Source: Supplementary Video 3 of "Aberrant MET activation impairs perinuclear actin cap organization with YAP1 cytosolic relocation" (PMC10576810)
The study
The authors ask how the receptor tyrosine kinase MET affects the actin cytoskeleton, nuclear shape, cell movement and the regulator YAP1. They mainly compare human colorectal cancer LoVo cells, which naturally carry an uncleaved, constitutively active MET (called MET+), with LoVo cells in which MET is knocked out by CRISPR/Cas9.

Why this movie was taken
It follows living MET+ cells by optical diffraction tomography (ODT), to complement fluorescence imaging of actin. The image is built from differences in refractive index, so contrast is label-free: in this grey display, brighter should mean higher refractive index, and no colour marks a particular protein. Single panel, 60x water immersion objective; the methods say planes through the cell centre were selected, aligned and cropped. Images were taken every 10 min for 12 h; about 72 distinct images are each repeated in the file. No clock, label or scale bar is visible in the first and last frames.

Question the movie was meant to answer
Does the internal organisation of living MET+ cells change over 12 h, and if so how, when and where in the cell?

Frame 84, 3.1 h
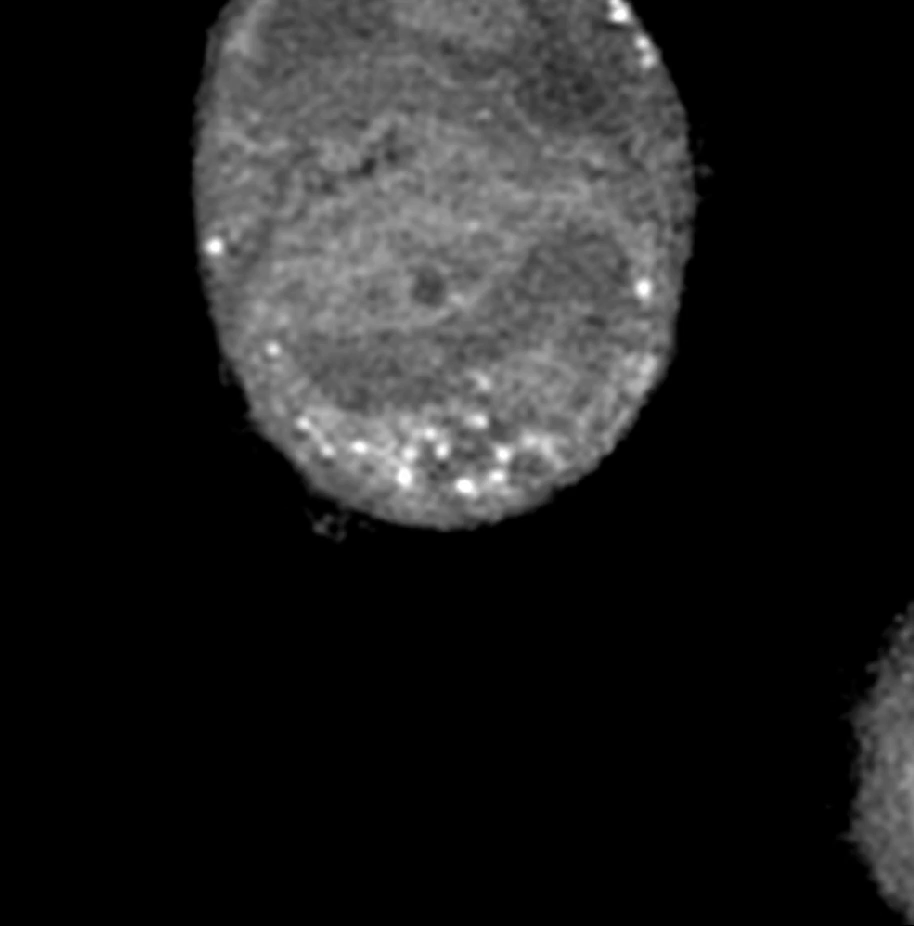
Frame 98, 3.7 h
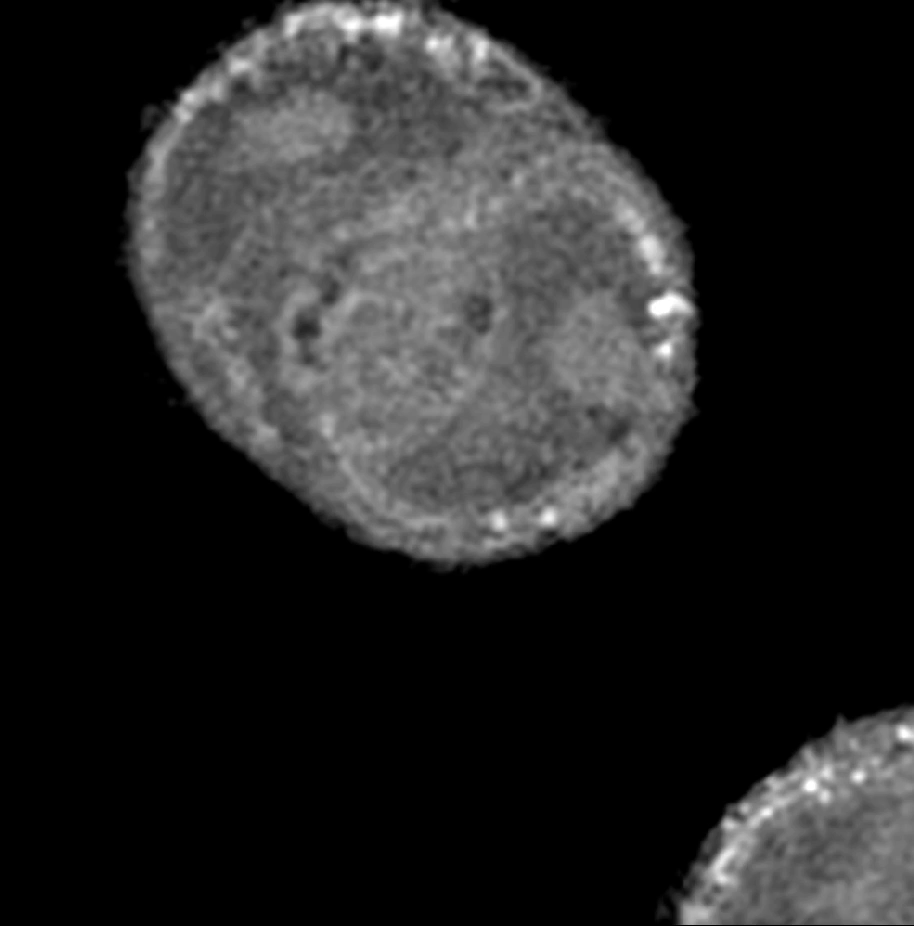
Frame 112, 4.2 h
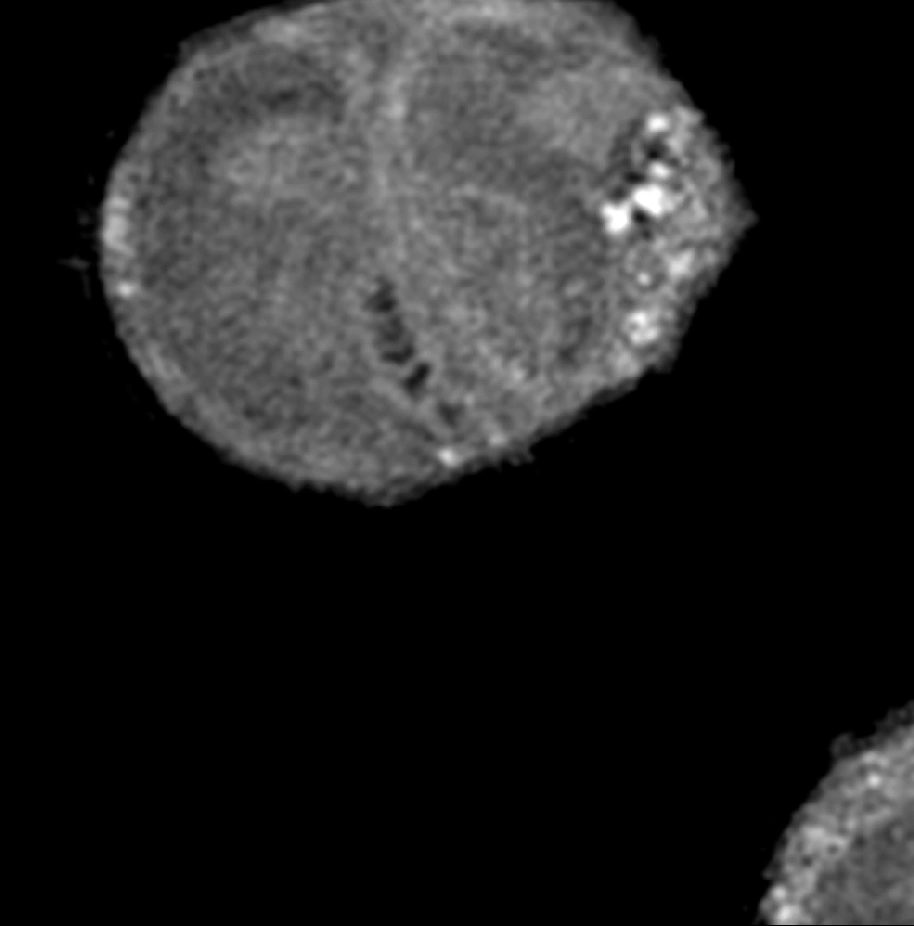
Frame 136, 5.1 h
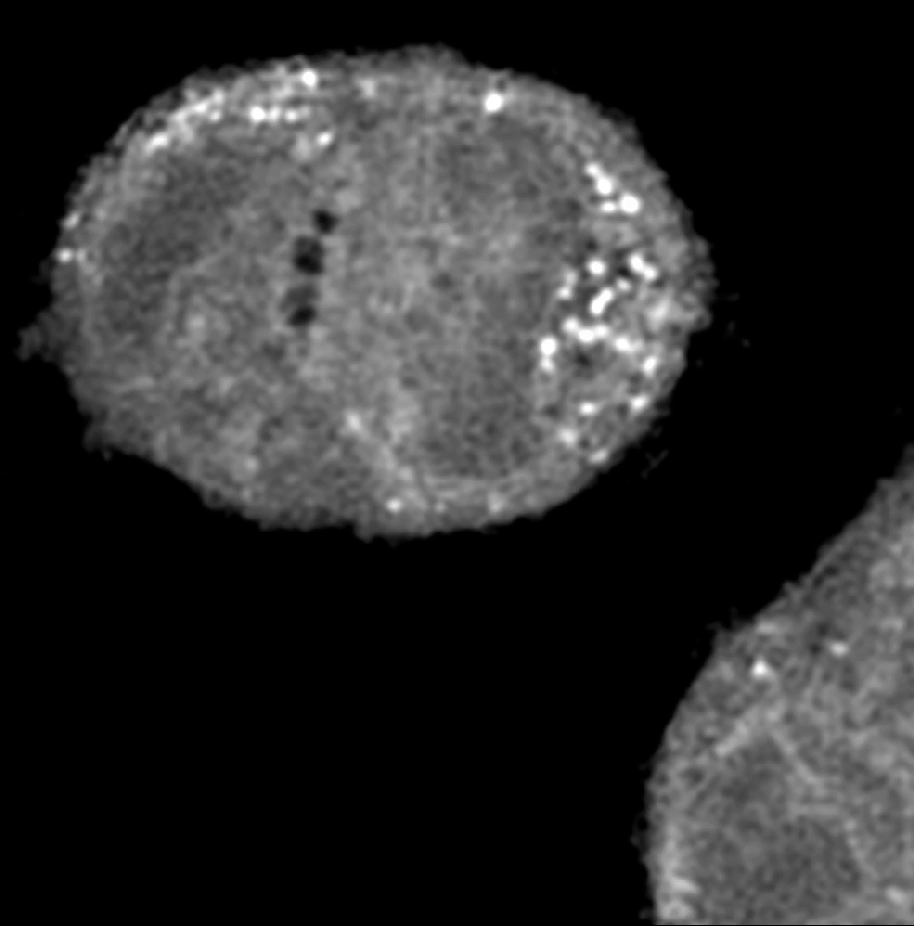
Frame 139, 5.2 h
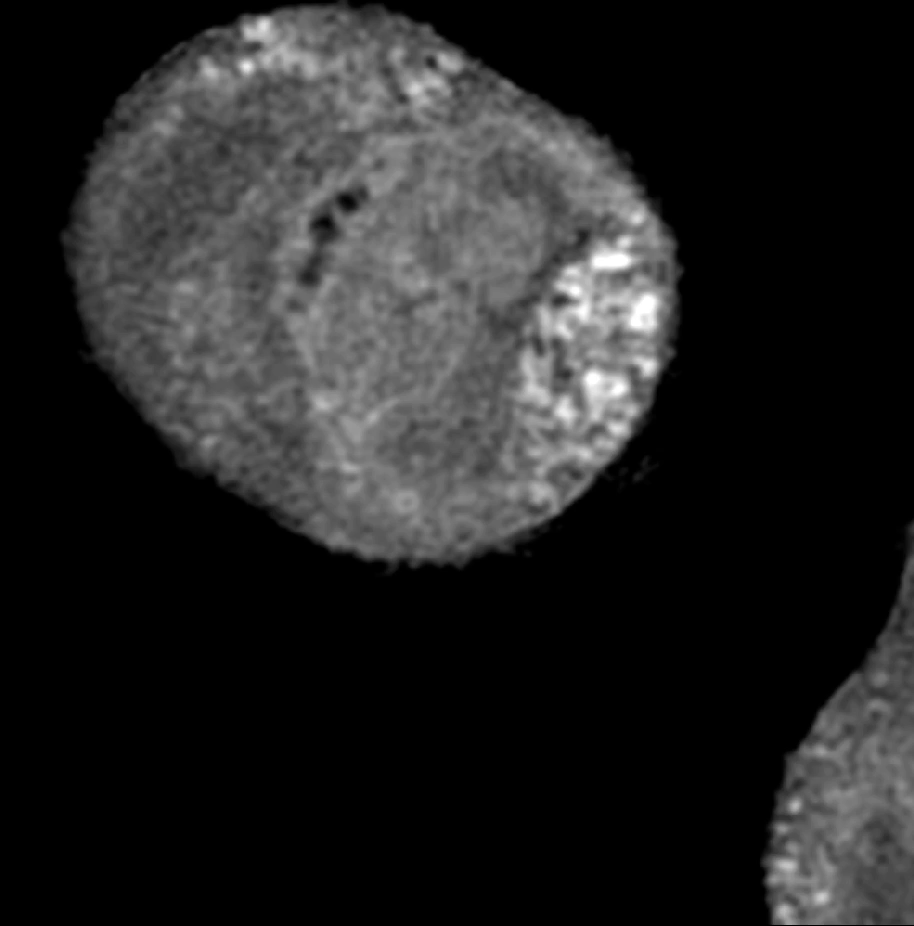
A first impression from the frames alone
A row of similar-sized low-density spots at the junction, separated by dense bridges, becomes one cavity. Seen: a faint row appears at about 3.1 h, aligns with the seam by 4.2 h, and forms an almost ladder-like chain at 4.4-5.2 h. The spots broaden and join at 5.5-6.2 h. Established: in other systems, microlumens at a contact can coarsen under fluid pressure, and hepatocyte canaliculi are crossed by apical bulkheads. Inference: the doublet probably builds a lumen by widening and merging many small junctional openings rather than by opening one vacuole. The dense bridges could be remaining adhesion sites or bulkhead-like apical folds. Label-free capture of this in a colorectal cancer doublet with constitutively active MET is not mentioned in the background. A slit crossed by microvilli, or one ribbon cut repeatedly by the plane, would look similar.

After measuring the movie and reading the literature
Beaded gap between two cancer cells becomes one
In one pair of touching colon cancer cells, a broken row of watery gaps about one micrometre apart gives way to a single cavity, although one shifting optical slice cannot show whether the gaps were ever truly separate or even lay between the cells.

This is one event in one pair of LoVo cells. The decisive tests, 3D connectivity and membrane or apical markers, cannot be run on a single optical section, so what follows separates appearance from mechanism.

The appearance is largely real. From 4:00 to 5:20, 9 of 9 distinct images show three to five dark minima, mostly about 0.8-1.5 um apart, near the seam between the cells; strips beside it show almost none. At one fixed threshold the dark area is broken into 2-5 pieces, and from 5:30 at least 91% of it is one piece in 16 of 16 images. Images of similar area before and after still differ.

Several measurements weaken the account. Smooth slits added to real cytoplasm also look beaded; the row is more broken than such slits in 5 of 9 images, borderline in some, and not at all at 4:10. Deep bridges persist in 4 of 11 later images, and joining depends on threshold. The faint row at 3.1 h is near background texture, spots are often unequal, and dark area drops tenfold in one 10 min step and partly recovers in the next. Methods say central planes were selected and aligned, so the slice is not fixed and no spot can be followed.

The best reading is a narrow lumen along the contact, lined with or crossed by projections, that widens. The paper's electron micrograph shows packed microvilli-like projections in mature structures, and its tomogram shows internal strands. I lean slightly to one slit with projections over separate openings. Intracellular apical vacuoles are a strong rival: the row sometimes lies beside the seam, and the other MET+ movies show a cavity or actin focus inside single cells. Fluid pressure, adhesions, bulkheads and MET as causes are untested.

No other movie captures formation, so repetition is not testable. No chain or cavity was seen in 50 of 50 distinct knockout images, but that is one movie.

The paper shows the row at 4:00 and the joined body at 5:30 in Fig. 2g. Its text speaks only of progressive patch development and membrane invagination in the passages searched. A round spot like the one at 0:40 coexists with the row, so it may not be the precursor.

Microlumens that fuse are known in pancreatic cancer organoids, hepatoblasts and theory; microvillus-rich vacuoles open MDCK lumens. What remains new is one label-free example in a LoVo doublet.

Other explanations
1. Separate microlumens that coalesce (about 22%, sub-case of the lumen reading). For: more broken than added slits in 5 of 9 images. Against: 4 of 9 not significant, no spot tracked, counts fluctuate, beading persists in some later images.
2. One slit or sheet that looks beaded through microvilli, section angle and texture (about 28%, other sub-case). For: null slits give 2 minima; microvilli in TEM; later cavities split at deep thresholds. Against: real breaks usually exceed the plain-slit null, so texture alone is not enough.
3. Intracellular vacuoles or vacuolar apical compartments in one cell, fusing or discharging beside the contact (about 35%). For: cavity or actin focus inside single cells in three other movies; row beside the band at 4:20; separate round vacuole nearby; MDCK doublets do this (PMC13547361). Against: long row parallel to the seam.
4. Surface invagination internalising microvilli, the authors' proposal (about 10%). No opening to the outside is seen in this section; 3D needed.
5. Pure imaging artefact (under 5%): present in 9 of 9 consecutive distinct images, absent from nearly all side strips.
Bulkheads or adhesions as the bridges: under 10%; nothing in the pixels separates them from microvilli.

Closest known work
Nearest opened: PMC11269295: mouse pancreatic cancer organoids nucleate, swell and fuse microlumens. Same: cancer epithelium, microlumens joining. Differs: multicellular organoids, transmitted light and fluorescence.
PMC8329733 (opened): hepatoblasts start several lumina that elongate and fuse; bulkheads cross them, and a single section cannot tell continuous from divided. Same: ladder look and ambiguity. Differs: liver cells, LifeAct, EM and 3D.
PMC8445475 (opened): theory of a chain of micrometric lumens coarsening. Same: geometry. Differs: theory.
PMC13547361 (opened): microvilli-rich vacuoles fuse at MDCK doublet contacts; similar vacuoles in Caco-2. Same: doublet, microvilli. Differs: intracellular route.
PMC10656516 (abstract only): microlumens in adhered vesicles.
PMC10576810 (source, opened): same movie, actin-patch reading.
Left as new: only a label-free, time-resolved example in one LoVo doublet. None was found in my searches, which do not prove absence.

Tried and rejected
A dark-area detector on all ODT movies was not specific, so absence in MET-KO rests on viewing all 50 distinct images. "Later images look joined only because the cavity is larger": not supported at similar area and fixed threshold, but weaker when thresholds vary. "Beading is only texture": tested twice with added slits; unlikely overall, not excluded in individual images. "The row grows from the 0:40 vacuole": not supported, a similar vacuole sits beside the row. A cavity needs a cell contact: counted against by single cells in Videos 1, 2 and 4. Frame repeats removed.

